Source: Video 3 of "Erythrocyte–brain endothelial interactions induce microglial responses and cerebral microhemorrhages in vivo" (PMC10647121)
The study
The authors take red blood cells (RBC) from mice, treat them with the oxidative stressor tert-butylhydroperoxide (t-BHP, 3 mM, 30 min) to age them artificially, or with PBS as control, label them and inject them into the bloodstream of adult male mice. They then follow the cells in brain vessels of living, isoflurane-anaesthetised mice by two-photon microscopy through a cranial window over the somatosensory cortex.

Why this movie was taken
It shows the t-BHP-treated group, 4 h after injection; other movies show PBS-treated cells or later times. The host is a Tie2-GFP mouse, so the endothelial cells of the vessels are green. The injected RBC carry the red membrane dye PKH26; the mouse's own RBC are not labelled. Red over green can look orange. Single panel, 80 frames. Single-cell flow recordings were made at 32 frames per second for 3–5 min; the time step of this file is not stated, and no clock or scale bar is visible.

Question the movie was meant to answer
How do t-BHP-treated RBC behave inside brain capillaries 4 h after injection?

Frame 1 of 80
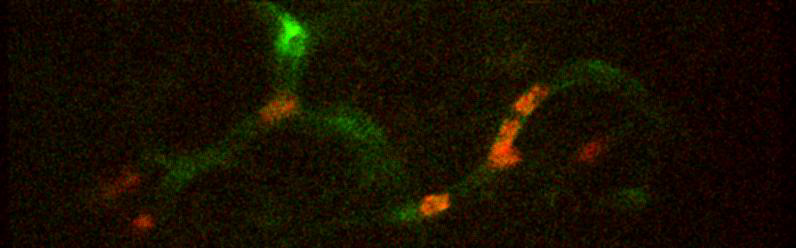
Cortical capillaries carry red blood cells in single file through tubes about as wide as the cells or narrower, so flow depends on each cell folding easily and sliding past the endothelium without sticking. Here Tie2-driven GFP marks the endothelial wall, and PKH26 marks the membranes of the injected, t-BHP-treated cells. The host's own red cells are unlabelled, so a lumen that looks empty may be full of them. In other work, t-BHP oxidises haemoglobin, lipids and the membrane skeleton, which stiffens red cells and exposes phosphatidylserine, a ligand for endothelial and phagocytic receptors. The movie tests whether such cells still pass through after 4 h in the circulation.

At this moment, several treated cells occupy the network. One sits at a capillary fork, where a stiff or sticky cell might be expected to lodge. Another group lies end to end in a curved segment, the lowest part broad and wedge-shaped, probably two or more cells pressed together or one deformed cell. A separate cell lies further along the same path, and fainter ones are probably partly out of focus. The compact outlines would suit slow or halted cells, but one frame cannot separate a stalled queue from a passing train, nor adhesion from mechanical plugging.

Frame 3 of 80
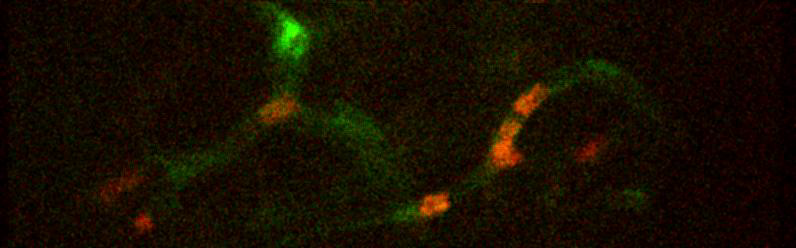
The treated cells are stalled, at least over this short interval. The cell at the fork, the group in the curved segment and the cell further along the same path all keep their places, and the wedge keeps its shape apart from flicker at its edges. In other work, red cells in mouse cortical capillaries typically travel about 0.5–2 mm/s, so at 32 frames per second a flowing cell would move several cell lengths between frames; a slower frame rate would make this stillness more striking. That argues against the passing train left open earlier.

The gap between the group and the next cell also persists, so these cells are not being pushed together. Plasma or unlabelled host cells, possibly halted too, could fill it. One plug can stop a whole segment, so each labelled cell need not be stuck itself. Brief stalls also occur in healthy capillaries, so how long these last matters, and adhesion remains unproven.

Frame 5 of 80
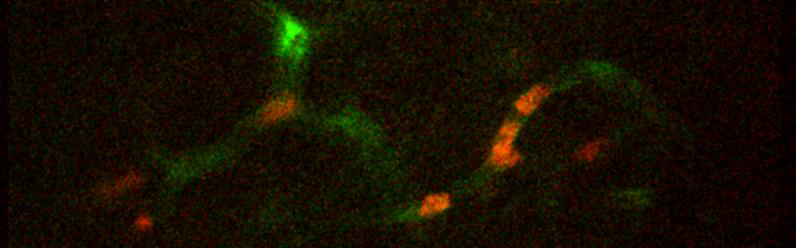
The treated cells remain arrested: the fork cell, the curved group and the cell further along the path hold their places, and no labelled cell enters or leaves these segments. The small changes in the wedge's outline and in the fainter cells are no larger than frame-to-frame flicker, so they do not show creeping or reshaping.

The narrow space between the uppermost cell of the group and those below it also persists. Flow strong enough to move a loose cell would be expected to close or widen it, so pressure along this segment is probably weak, or each cell is held separately by the wall. Whether host blood still slips past is unknown, because neither plasma nor host red cells are labelled. Stillness at both the fork and the curved segment could mean several independent lodging points, or one obstruction stopping flow through connected branches.

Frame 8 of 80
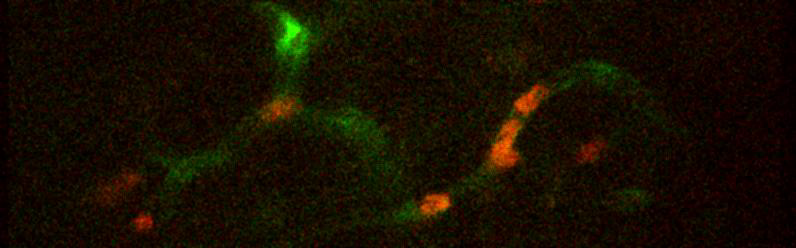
The treated cells stay stalled: every labelled cell keeps its place and order, and none passes through. The lower two segments of the curved group look more continuous now, but that join varies from frame to frame, so it does not show cells merging or being pushed together.

The cells also do not rock back and forth. A loosely held cell might shift a little with pressure pulses or changing flow in neighbouring branches, so this stillness fits firm wedging or wall attachment, though a fully stagnant segment would look the same. The labelled cells of the group span much of the lumen, with endothelial GFP along their edges, leaving little visible room for host cells to pass. The wedge keeps its sideways bulge. Averaged over the frames so far, a weak band of endothelial GFP, about as wide as a capillary, runs sideways from it, so the bulge probably points into the mouth of a side branch that dips out of focus. A second cell pressed beside the first remains possible.

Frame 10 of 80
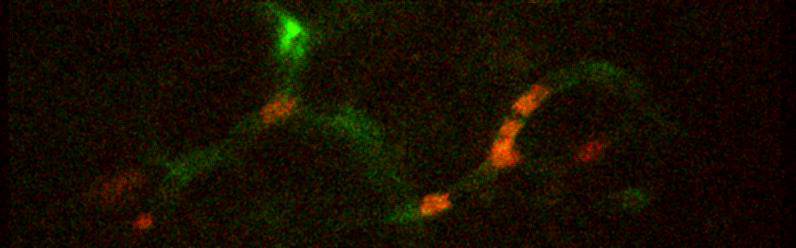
The treated cells are still stalled: the fork cell, the curved group, the cell further along and the fainter cells all keep their places. A slight narrowing between the upper and lower parts of the wedge is present when the frames so far are averaged, and the wedge covers about 1.8 times the area of a single neighbouring cell. Both favour two cells pressed end to end over one deformed cell, although the narrowing is shallow.

The endothelial GFP of one fork branch can be followed, faintly, down to the separate cell beyond the curved group, where it meets the tube from the group and a third tube leading away. That cell therefore also sits beside a junction, and the stalled cells probably lie in one connected path. That makes a shared loss of flow plausible, with one firm plug holding back cells that are not themselves stuck. Against this, a junction normally offers blood another way out, so stopping cells there would probably need wedging or adhesion on the spot, or little pressure difference across all its branches. Without labelled plasma, the movie cannot yet choose between these.

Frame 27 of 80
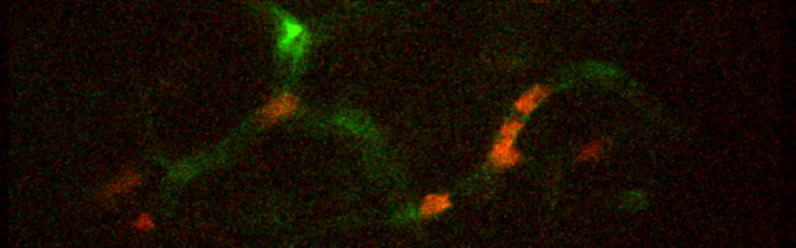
The treated cells remain stalled through this longer stretch. The curved group, the cell beyond it and the fainter cells keep their places and order, and no other labelled cell is seen passing. The one exception is slight: towards the end of the interval the fork cell's rear, which lies in the arm leading to the fork, starts to draw towards the fork, by only a few per cent of the cell's length. This cell may be held a little less rigidly than the others, although a small tilt or focus change could look similar. The wedge keeps its sideways bulge and its slight narrowing, so there is no sign of those cells folding their way through, as a deformable red cell under driving pressure might.

Persistence rules out a momentary hesitation of a frame or two, but its meaning depends on the unstated time step. At 32 frames per second, all 27 frames would span under a second. In other work, mouse cortical capillaries also stall spontaneously, mostly for less than 8 s (PMC10495839). Several treated cells halted together is suggestive, but arrest caused specifically by oxidative damage still needs the PBS comparison.

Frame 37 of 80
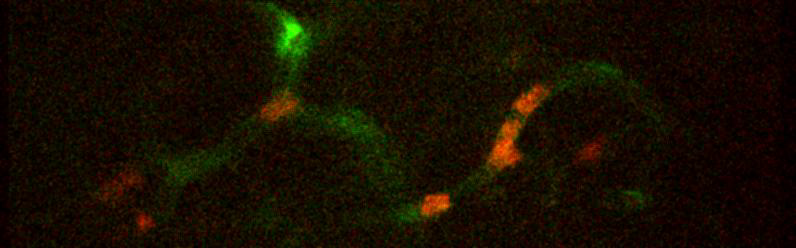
The treated cells stay arrested, and no other labelled cell passes. The curved group, the cell beyond it and the fainter ones end this interval where they began. The fork cell completes its slight shift: its rear now lies about a fifteenth of a cell length nearer the fork than at the start of the movie, while its front has hardly moved. The cell has been drawn in or tilted a little, not carried on, so any push on it is too weak to free it.

Endothelial GFP continues faintly from the wedge to the separate cell, which supports their lying in one capillary. The bulge reaches sideways beyond the line of that tube, and the weak GFP band that continues from it makes a side-branch opening the likeliest explanation. A cell partly taken into or through the wall is a weaker alternative. In other work, cultured brain endothelial cells bind and engulf t-BHP-treated red cells over hours (PMC6135875), so no progress would be expected in a short recording. The wall is dim here, and the view cannot separate a cell inside the endothelium from one above or below it.

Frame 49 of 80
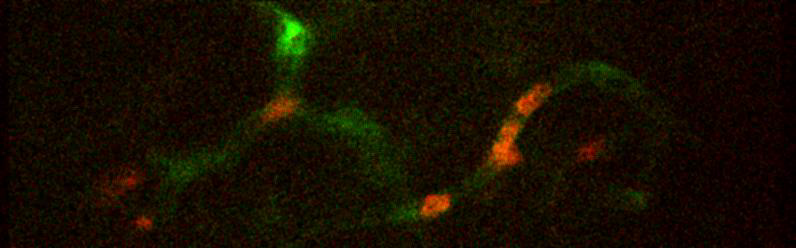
The treated cells remain arrested. The fork cell, the curved group, the cell beyond it and the fainter cells all end the interval where they began, and the gaps between them stay open. The wedge keeps its bulge, and its narrowing comes and goes only as flicker.

PKH26 also stays confined to compact cell bodies, with no lasting shed fragments or spread of dye into the neighbouring wall. The cells are therefore not visibly breaking up, although slow lysis or uptake would not show in a short recording, and loss of haemoglobin could leave the labelled membrane behind.

The lack of labelled traffic does not prove that the whole network has stopped, because unlabelled host cells could still be moving in the GFP-lined branches. A passing labelled cell is unlikely to have been missed: at 32 frames per second and usual capillary speeds of about 1 mm/s, it would cover only a few cell lengths per frame and appear in several frames. What the movie shows is a persistent halt of these particular cells, not how common stalling is among all the injected cells.

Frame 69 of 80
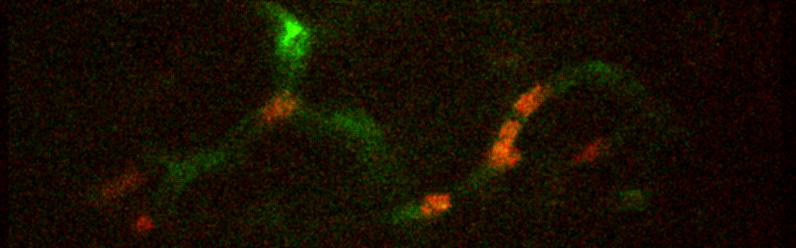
The treated cells are still arrested: the fork cell, the curved group, the cell beyond it and the fainter cells keep their places, order and spacing, and no other labelled cell is seen passing. The waist in the wedge and the gap above it sharpen and blur from frame to frame, with no lasting change.

The endothelial tube also shows no clear narrowing or widening around these cells, so the vessel is not visibly tightening onto them or relaxing to release them. A constriction set up earlier, for example by pericytes, remains possible because the arrest itself was not recorded. The upper cells of the group lie lengthwise and fill much of the tube, so they are probably close-fitting enough for friction or modest adhesion to hold them. If host cells are blocked too, oxygen delivery through this segment would fall, but neither flow nor oxygen is measured here.

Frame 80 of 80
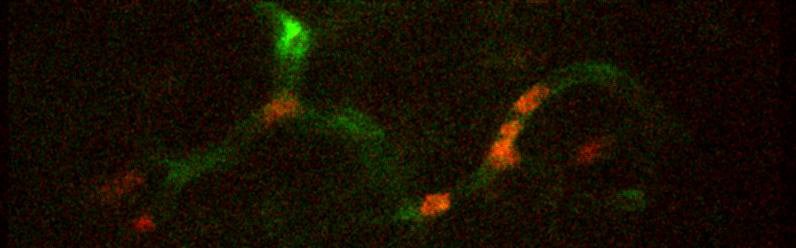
The treated cells end the movie still held. The curved group, the cell beyond it and the fainter cells are where they began, the fork cell differs only by its slight shift towards the fork, and no labelled cell is seen joining or leaving them. So, 4 h after injection, these t-BHP-treated cells are retained in cortical capillaries. If the file runs at 32 frames per second, the 80 frames cover only about 2.5 s, so how long each cell has been held is unknown.

Halts at several places make a single plug a less complete explanation. The smallest body lies at the visible end of a GFP-lined branch beyond the fork, while two fainter cells have no visible link to the main path. Oxidative stiffening and phosphatidylserine-mediated adhesion probably act together, since a stiff cell that fits tightly also has more contact with the endothelium. The movie does not test either mechanism. Plasma labelling would show whether flow persists around the cells, and blocking phosphatidylserine would test adhesion. The wedge's bulge probably marks a side-branch mouth, and no uptake into the wall is seen.

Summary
Cortical capillaries are about as narrow as a red cell, so flow depends on each cell folding and sliding past the endothelium without sticking. Four hours after injection, the t-BHP-treated cells seen here were not passing through. From frame 1 to frame 80, the group packed end to end in a curved segment, the cell beyond it and several fainter cells kept their places. The fork cell stayed too, apart from its rear drawing about a fifteenth of a cell length towards the fork around frames 21–35. No labelled cell passed in any frame. The GFP-marked vessel did not visibly change calibre, and the cells did not break up. Stiffening (PMC11820542) and phosphatidylserine exposure with adhesion to brain endothelium (PMC6135875), known effects of t-BHP in other work, probably hold them, but neither was tested. At 32 frames per second the file would cover about 2.5 s; its true duration is unstated, and the arrest itself preceded recording.

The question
In this field, t-BHP-treated cells are stalled in brain capillaries at 4 h, singly, at a fork and in a packed group. Frames 1, 5, 27, 49 and 80 show the same arrangement. The movie answers the question partly. It shows that these cells are halted, but not for how long, what share of injected cells stall, or whether host blood stops too. It cannot separate adhesion from mechanical plugging or upstream loss of flow. The paper's PBS movie at 1 h (Video 1) is a useful caution: many PBS-treated cells stream through, yet one sits at a branch for 60 of 80 frames before leaving. Stillness for 80 frames is therefore weak evidence of oxidative damage; the number of cells held together with no labelled traffic says more, though the times after injection differ. In the same capillaries at 24 h (Video 4), the fork, the curved segment holding the group and the tube just beyond it are free of stalled label, while other labelled cells sit further round the same curve. The 4 h stalls at those sites were thus not permanent, although whether the same cells moved on is unknown.

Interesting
1. The fork cell is the only bright cell that shifts relative to the others, and it does so towards the fork. At 24 h a labelled cell runs the same way, up that arm, through the fork and out by the stem. The stalled cell may have felt a weak push in the normal flow direction. Confidence is low, because the shift is tiny and a tilt could mimic it. Longer recording with labelled plasma would test it.

2. The wedge's bulge continues into a faint GFP band, probably a side branch leaving the focal plane, so the wedge may be cells caught at a branch mouth. The two fainter bodies outside the main path have labelled counterparts in nearly the same places at 24 h. They may be long-held cells in deeper capillaries or, more speculatively, cells taken up by the endothelium or moved outside the vessel. Confidence in any exit is very low. Z-stacks, an endothelial surface stain and microglial labelling would distinguish these.

3. The fork cell lies about two cell lengths from an intensely GFP-positive swelling, probably an endothelial cell body. Such bulges might narrow the lumen and favour lodging, but at 24 h the passing cell slows only briefly in the stem and then crosses the swelling, so it is no fixed barrier. A link is a guess. Nuclear labelling and mapping many stall sites against endothelial nuclei and forks would test it.

